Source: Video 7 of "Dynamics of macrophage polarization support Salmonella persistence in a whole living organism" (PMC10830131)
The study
The authors inject Salmonella Typhimurium into the hindbrain ventricle, a closed brain cavity, of zebrafish embryos 2 days after fertilization, and follow bacteria and immune cells in the living, anaesthetised animal.

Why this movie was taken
It is part of the work on macrophage activation state in the first hours after injection. The fish are Tg(mfap4:mCherry-F/tnfa:GFP-F): macrophages carry membrane-targeted mCherry (red), and cells switching on tnfa, a pro-inflammatory cytokine gene used as a marker of M1-like activation, carry membrane-targeted GFP (green). Red and green in the same cell appear yellow to orange. Bacteria express E2Crimson (magenta). Left panel: larva injected with PBS (control). Right panel: larva injected with Salmonella. Spinning-disk confocal, maximum projections, one image per hour, from 3 to 14 hours post-infection (hpi, printed top left of each panel). Scale bar 30 µm.

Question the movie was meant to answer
How do the macrophages at the injection site and their tnfa reporter signal behave over these hours, and does this differ between PBS and Salmonella?

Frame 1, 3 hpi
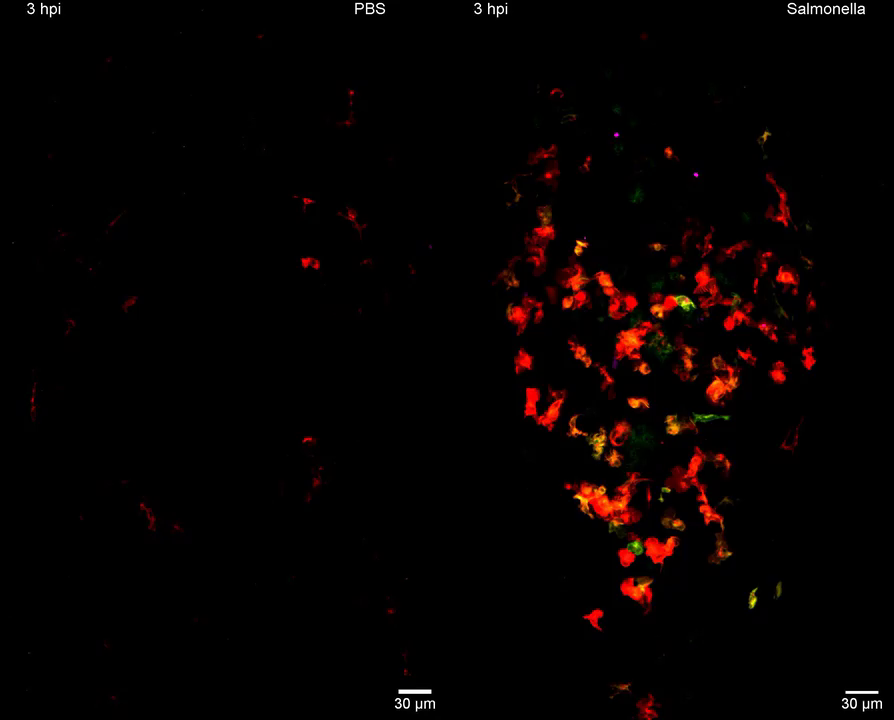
The hindbrain ventricle is a closed, fluid-filled brain cavity that normally holds few macrophages, so cells gathering there must mostly come in from surrounding tissue and blood. Macrophages sense Salmonella through pattern-recognition receptors such as those for LPS and flagellin; NF-κB signalling then drives cytokine genes including tnfa. Here mfap4 marks the macrophages and the tnfa reporter marks those turning M1-like. PBS controls for the injection wound itself, and the movie asks how recruitment and activation develop over the following hours.

By 3 hpi the infected animal has already recruited strongly, but activation lags behind. Dozens of macrophages crowd the cavity, many rounded or clumped, covering over thirty times the area of the sparse, dim, often thin macrophages in the PBS larva, which lie mostly around the periphery with no evident tnfa signal. Bacteria, not injury alone, therefore probably drive the influx, although recruitment itself preceded this frame.

Most infected-side macrophages show mfap4 alone; only about 15% of the macrophage area carries clear tnfa reporter as well. Because GFP must be made and mature, those cells probably began tnfa induction well before 3 hpi. A few cells show mainly tnfa reporter and may be weakly mfap4-expressing macrophages or another cell type. Few bacteria are visible: the two brightest spots lie ahead of the crowd with no macrophage around them, while fainter ones overlap macrophages, which suggests uptake, but a projection cannot prove it.

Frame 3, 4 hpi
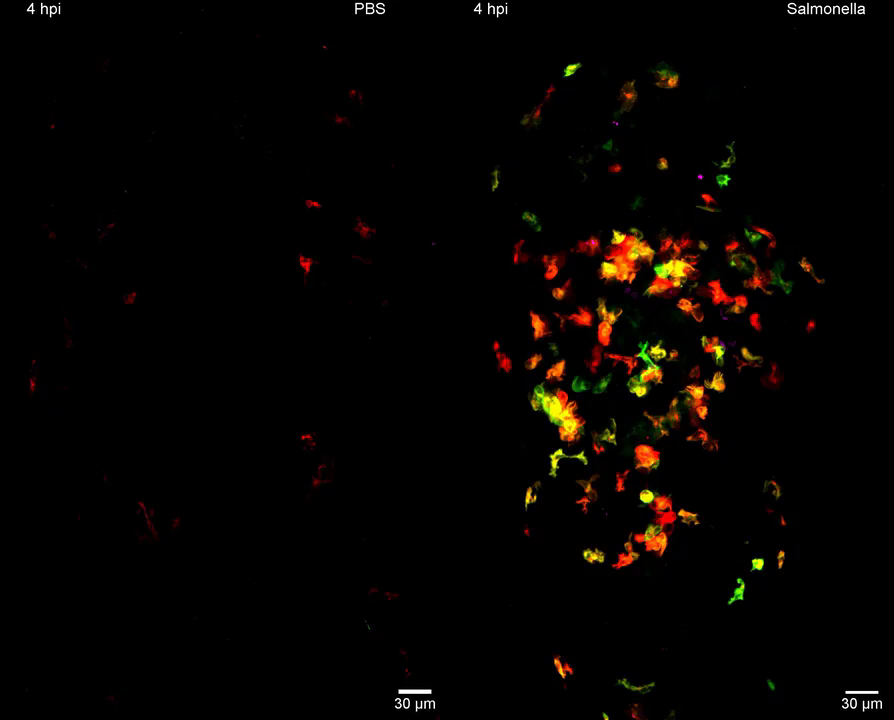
The infected animal's macrophages are shifting as a population toward the M1-like state. At 3 hpi most showed mainly mfap4; now many carry strong tnfa reporter alongside it, and more cells than before show mostly tnfa reporter. A rise within one hour fits GFP accumulating from transcription begun earlier, though newly arrived activated cells could contribute, since hourly sampling prevents following most individuals.

The macrophages have also rearranged, with several now packed into tight, strongly tnfa-positive clusters, possibly around bacteria or dying cells. Yet tnfa-positive cells include both rounded and branched forms, and some lie at the cavity's edges, away from visible bacteria. Activation may therefore spread through cytokines or shed bacterial products, or these cells may have met bacteria earlier and moved.

The PBS larva's few macrophages barely shift and remain without evident tnfa signal, so injection injury alone does not reproduce this response.

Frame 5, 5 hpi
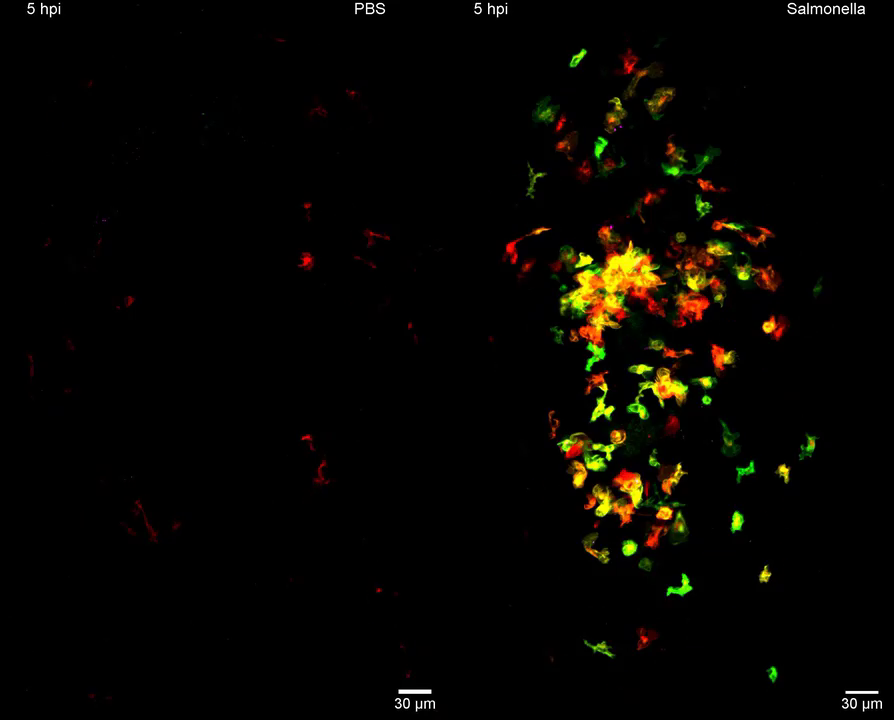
The infected animal's macrophages are gathering as well as activating. The separate clusters of 4 hpi have given way to one large, strongly tnfa-positive aggregate with smaller groups around it, while the cavity's flanks have thinned of mfap4-only cells. The cluster that lay apart on one side is no longer there, so its cells have probably crawled away or joined the aggregate. Such convergence fits macrophages following chemokines released by activated neighbours, or by infected or dying cells. Few bacteria are visible and none clearly sits at its core, though overlapping bright cells could hide them.

The tnfa reporter has also strengthened outside the aggregate, including in isolated, branched cells, so activation does not require crowding; stacked cells in a projection may exaggerate it inside. Cells showing mainly mfap4 persist among them, so induction remains asynchronous, perhaps reflecting later arrival or less bacterial exposure.

The PBS larva's macrophages stay sparse and without evident tnfa signal, with only slight shape and position changes.

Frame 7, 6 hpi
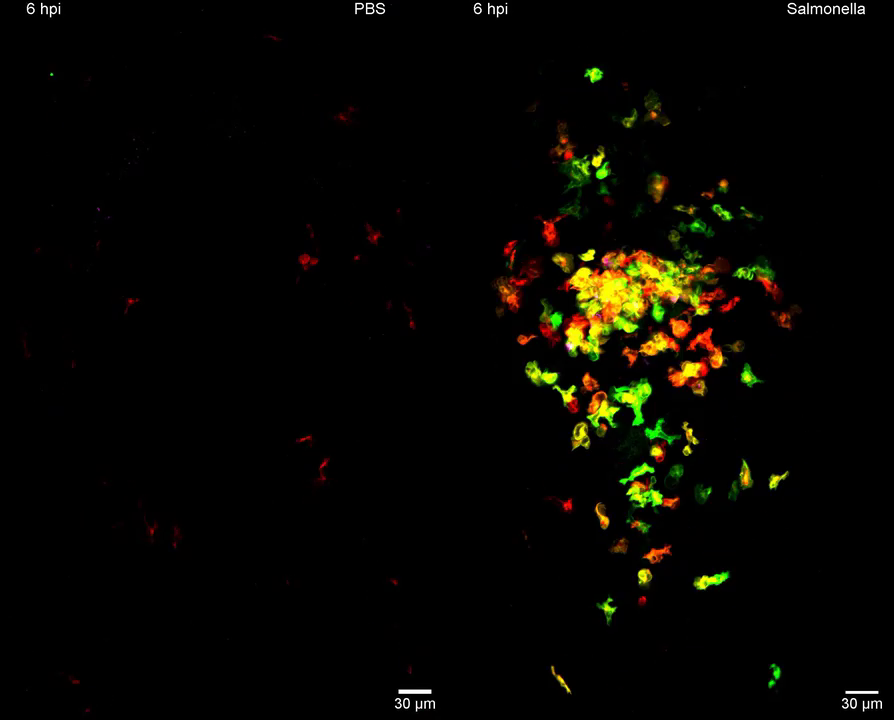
The infected animal's macrophages keep consolidating around one focus, and bacterial signal can now be made out there. The aggregate has widened and taken over the place of the mainly mfap4-positive group beside it at 5 hpi, where cells now carry strong tnfa reporter. Either those cells induced tnfa or activated cells moved in; hourly images cannot separate the two.

Small E2Crimson spots lie within the aggregate and at its edges, supporting the earlier idea that bacteria help anchor it. They could have been carried in by macrophages or have multiplied inside them.

The aggregate's cells look rounder and less ruffled, as if settling against one another, while the more scattered groups beyond it have thinned, probably by migrating inward. Mainly mfap4-positive cells still ring its flanks and may be later arrivals. Some distant tnfa-positive cells remain, one almost stationary, so not all are drawn in.

The PBS macrophages remain few, without evident tnfa signal.

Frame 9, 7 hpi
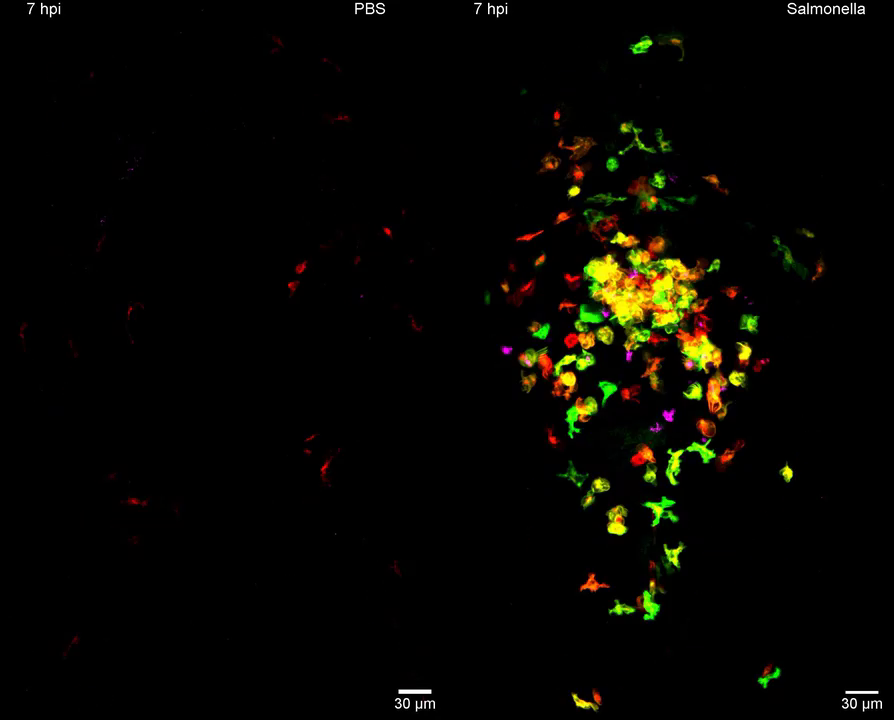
The infected animal's visible bacterial load is climbing steeply, and not only at the aggregate. The detectable E2Crimson area is about three times that at 6 hpi and roughly ten times that at 5 hpi, with nothing comparable in the PBS larva. Some bacteria still lie within the aggregate, but compact patches now also lie among the macrophages beyond it. Some overlap tnfa-positive cells, consistent with uptake, but others, up to roughly cell size, have no evident macrophage around them. These could be extracellular clumps, remains of dead infected macrophages, or bacteria inside unlabelled cells such as neutrophils. Bacterial growth probably contributes, though bacteria moving into view or out from under bright cells could too. The aggregate is therefore not the only place where bacteria collect.

The tnfa reporter has stopped spreading: about three quarters of the macrophage area carries it, as at 6 hpi. The main aggregate has narrowed from about 130 to 100 µm but stays strongly tnfa-positive, while a smaller cluster sits beside its rear flank and many single cells spread around it. Macrophages are thus redistributing rather than all converging, perhaps responding to several bacterial foci.

The PBS macrophages change position and shape but remain few, without evident tnfa signal.

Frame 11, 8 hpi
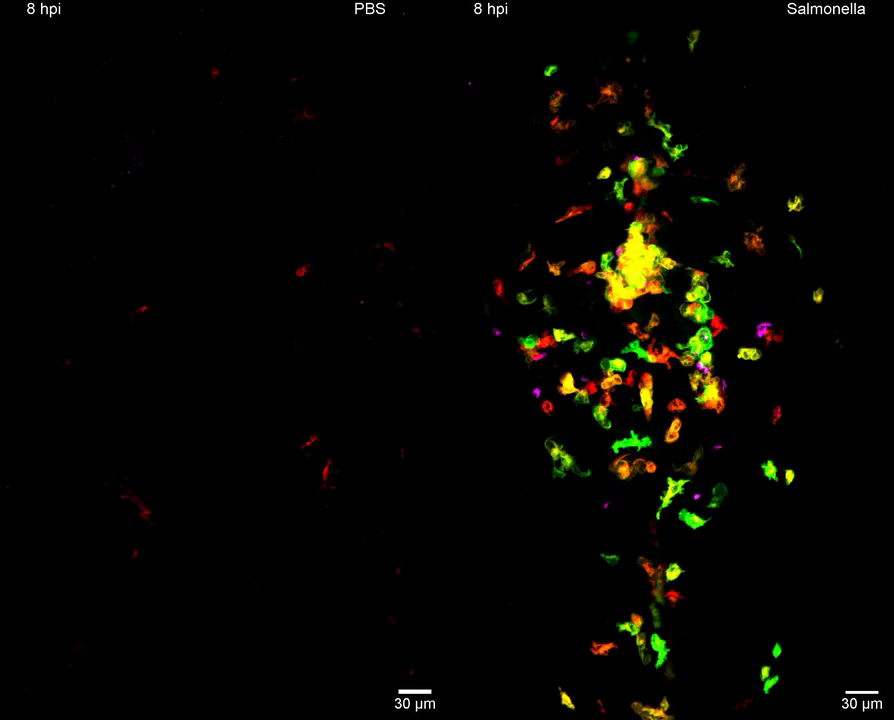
The infected animal's macrophages are splitting their effort: a core packs tighter while others regroup around it. The main aggregate has lost much of its breadth, from about 100 to 67 µm, and become a narrow, almost uniformly tnfa-positive mass along the midline. Some of its cells probably left, since a chain of rounded, tnfa-positive cells now lines one flank, linking up with the smaller cluster seen there at 7 hpi, although compaction or death could also shrink it. Just ahead of the core, a small clump of cells has gathered on the midline. Cell overlap prevents reading the brighter core as stronger induction per cell.

Bacteria lie along the flank chain, and a bright E2Crimson spot with a diffuse halo sits within the outline of a rounded tnfa-positive cell, the best sign of uptake so far. Yet another bacterial patch touches a mainly mfap4-positive macrophage, so contact alone does not predict reporter level; that cell may have met bacteria only recently. The conspicuous mid-cavity patches of 7 hpi are gone from that spot, and total bacterial signal has levelled off after its steep rise, so uptake or killing may now be offsetting any growth.

The PBS macrophages remain sparse, without evident tnfa signal.

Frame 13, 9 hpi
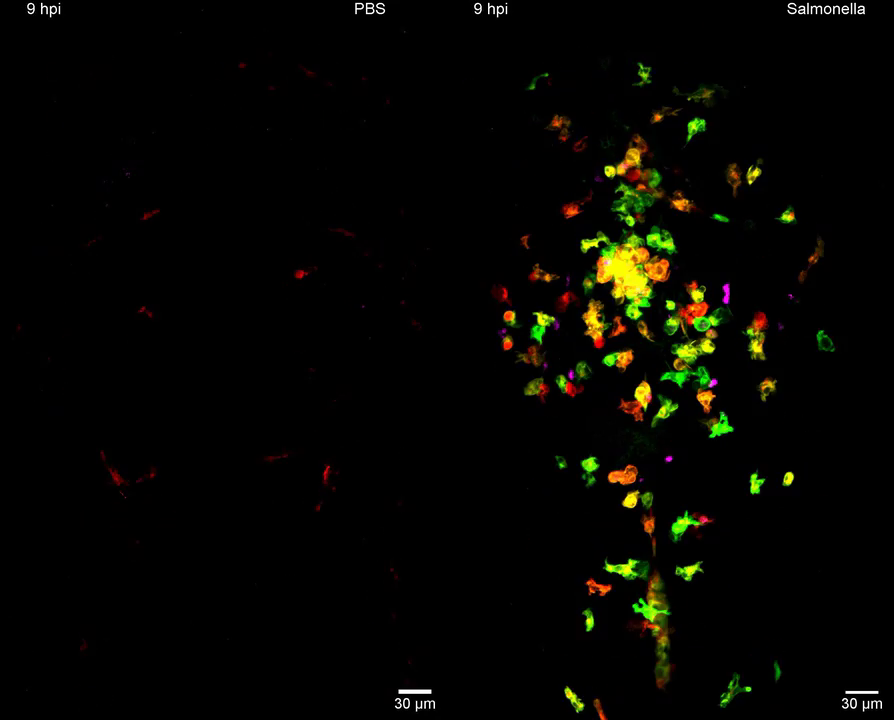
The infected animal's macrophages keep a persistent core while the cells around it keep regrouping. The midline aggregate has shortened from about 80 to 61 µm into a rounder mass, with individual rounded cells carrying both reporters at its rim. Their intact outlines suggest cells joining or leaving rather than wholesale collapse, though some death inside could be hidden. The flank chain seen at 8 hpi has loosened into smaller groups and single cells, so it was a transient association. Ahead of the core, by contrast, the small midline clump has grown into a second cluster, joined to the core by ruffled, mainly tnfa-positive cells.

Further back, a dim column carrying both reporters has become more obvious along the midline, with a stretched macrophage just ahead of it. These cells may be following a tissue boundary or vessel, but the direction of travel is unclear.

Bacteria remain scattered and slightly fewer: one spot overlaps a mainly mfap4-positive cell, another touches a tnfa-positive cell, and an elongated patch has no evident macrophage around it. A rounded tnfa-positive cell near the former chain again holds diffuse bacterial signal. Clearance looks incomplete, and tnfa reporter stays widespread but uneven.

The PBS macrophages shift and extend slightly, without evident tnfa signal.

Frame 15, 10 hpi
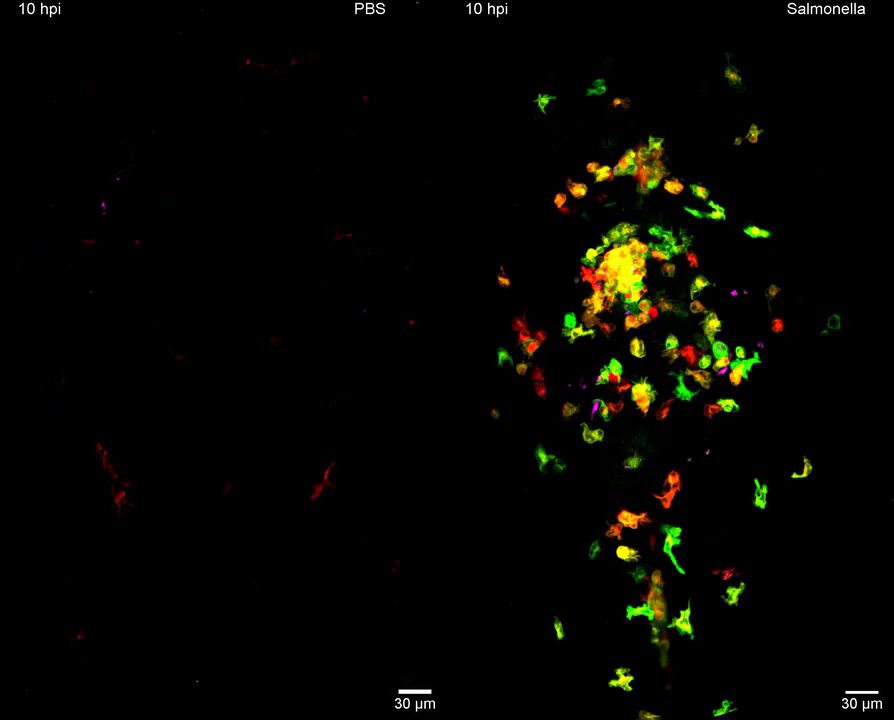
The infected animal's macrophages hold their core together while bacteria become scarcer around them. The midline aggregate keeps its overall area but has lengthened toward the rear, from about 61 to 81 µm, as cells carrying both reporters gather there, and mainly mfap4-positive cells press against its side. These could be newcomers without tnfa induction, so aggregate membership probably does not require it. The cells that bridged the core and the second cluster at 9 hpi have gone, leaving that cluster as a separate focus flanked by an arc of cells, perhaps following the cavity wall.

The detectable E2Crimson area has dropped to about half of its 7 hpi level. Where the isolated elongated patch lay at 9 hpi, two small spots remain, which favours break-up, perhaps by phagocytes nibbling at a clump. Another elongated patch lies against a curved, tnfa-positive macrophage, as if being engulfed. Killing and dispersal could both lower the signal, so a net decline is visible but its cause is not.

The dim posterior column has barely moved, which weakens the 9 hpi suggestion of migration.

PBS macrophages remain sparse and without evident tnfa signal. A speck in the bacterial channel there is probably autofluorescence, so the faintest infected-side specks need caution.

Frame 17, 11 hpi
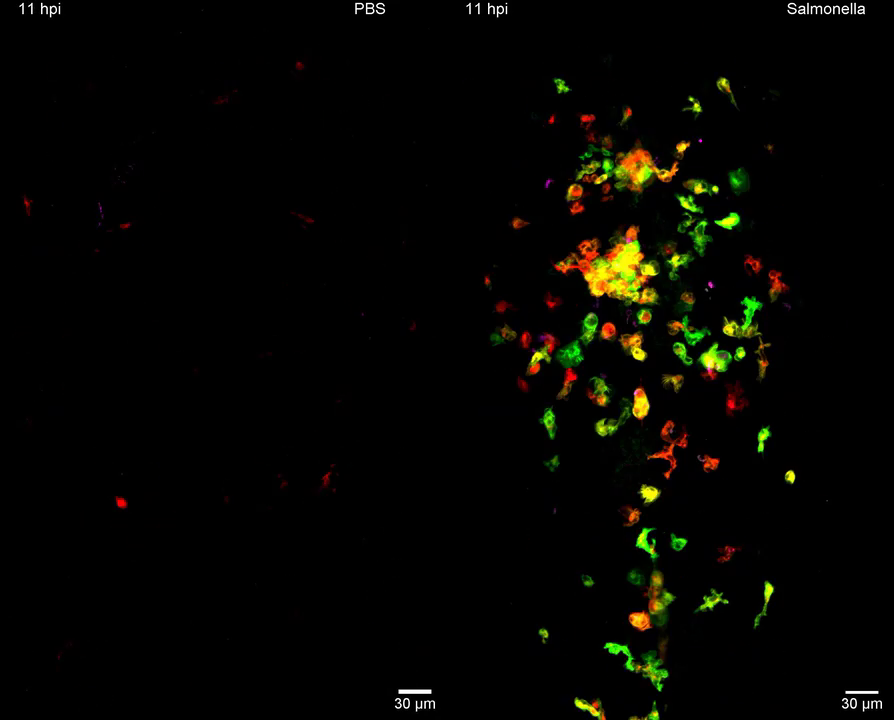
The infected animal's macrophages are still assembling around persistent foci while the rest of the cavity turns over. The midline core has broadened toward one flank, where ruffled, mainly mfap4-positive cells now join its strongly tnfa-positive centre, and the loose cells trailing behind it have gone. More mainly mfap4-positive cells also lie along the opposite flank. GFP usually outlasts transcription, so these are more likely newcomers than cells that switched tnfa off within an hour.

Beyond the core, tnfa-positive cells that were loosely grouped beside a bacterial patch have closed into a tight cluster over it. The patch keeps about the same detectable area but now appears as two pieces overlapping cells at the cluster's edge, and a neighbouring rounded tnfa-positive cell carries diffuse bacterial signal inside its outline. Engulfment in progress would explain this, though a projection cannot prove it. The elongated patch beside the curved macrophage is no longer visible there, and total bacterial signal keeps falling, yet free-looking spots remain elsewhere.

In the PBS larva, a stretched macrophage appears to have been replaced by a compact, rounded one, possibly the same cell retracting, without evident tnfa signal. Shape change alone therefore does not indicate M1-like activation.

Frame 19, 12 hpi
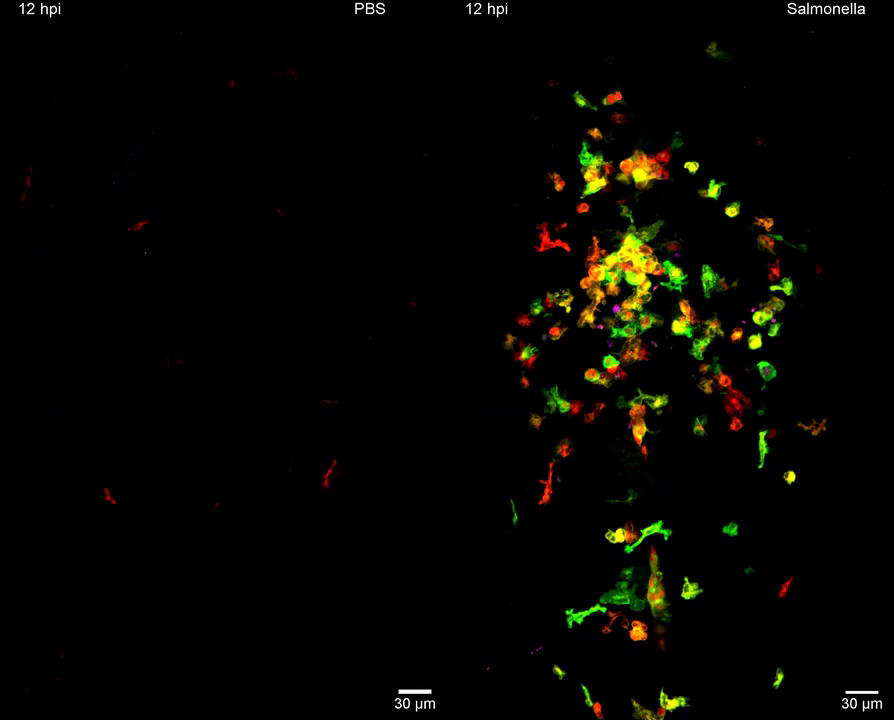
The infected animal's macrophages are loosening their core while keeping contact with it. The broad midline mass of 11 hpi has opened into a narrower front with two trailing arms, in which separate rounded cells carrying both reporters can be made out. Intact outlines favour rearrangement over mass death. A bacterial patch now lies between the arms, so cells may be extending toward it, or their spreading may have exposed it. The ruffled, mainly mfap4-positive flank has been replaced by cells carrying both reporters, fitting either tnfa induction in newcomers or exchange.

The tight bacteria-associated cluster of 11 hpi has dispersed, making it another transient association. Nearby, rounded tnfa-positive cells now surround several E2Crimson spots, and one tnfa-positive cell has faint bacterial signal within its outline, suggesting uptake. Bacteria therefore persist despite sustained, still uneven activation.

In the PBS larva, an elongated macrophage now lies near the compact one's former place, consistent with reversible shape change, again without evident tnfa signal.

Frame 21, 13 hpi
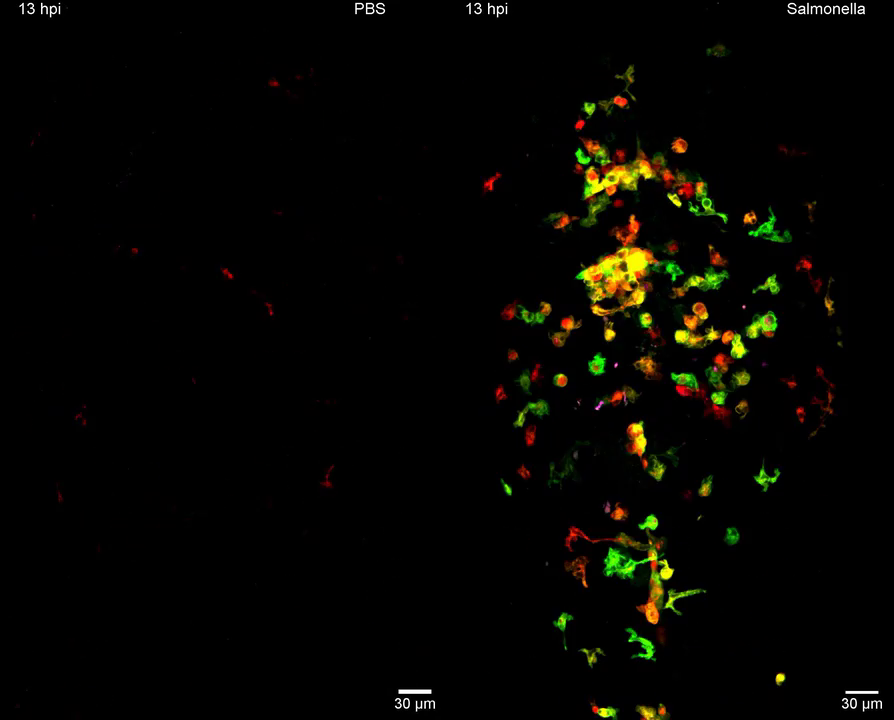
The infected animal's macrophages have pulled their core together again, so the loosening at 12 hpi was a brief fluctuation rather than the start of dispersal. Both trailing arms are gone, leaving a compact, strongly tnfa-positive mass with a curved cell along its rear edge. Rounded dark gaps inside it could be large vacuoles, unlabelled cells or simply cell interiors, since both reporters mark membranes.

Ahead of it, two separate clusters have joined into a band that extends along one flank as a chain of cells, probably through new contacts along the cavity wall.

The bacterial patch between the arms is no longer there, and the spots near the flank cells have mostly gone. Uptake or movement could explain this, but not complete clearance: elongated E2Crimson patches now lie beside a mainly mfap4-positive cell, and others look free. Activation remains widespread yet uneven.

PBS macrophages have changed position, without evident tnfa signal, so motility alone does not signify M1-like activation.

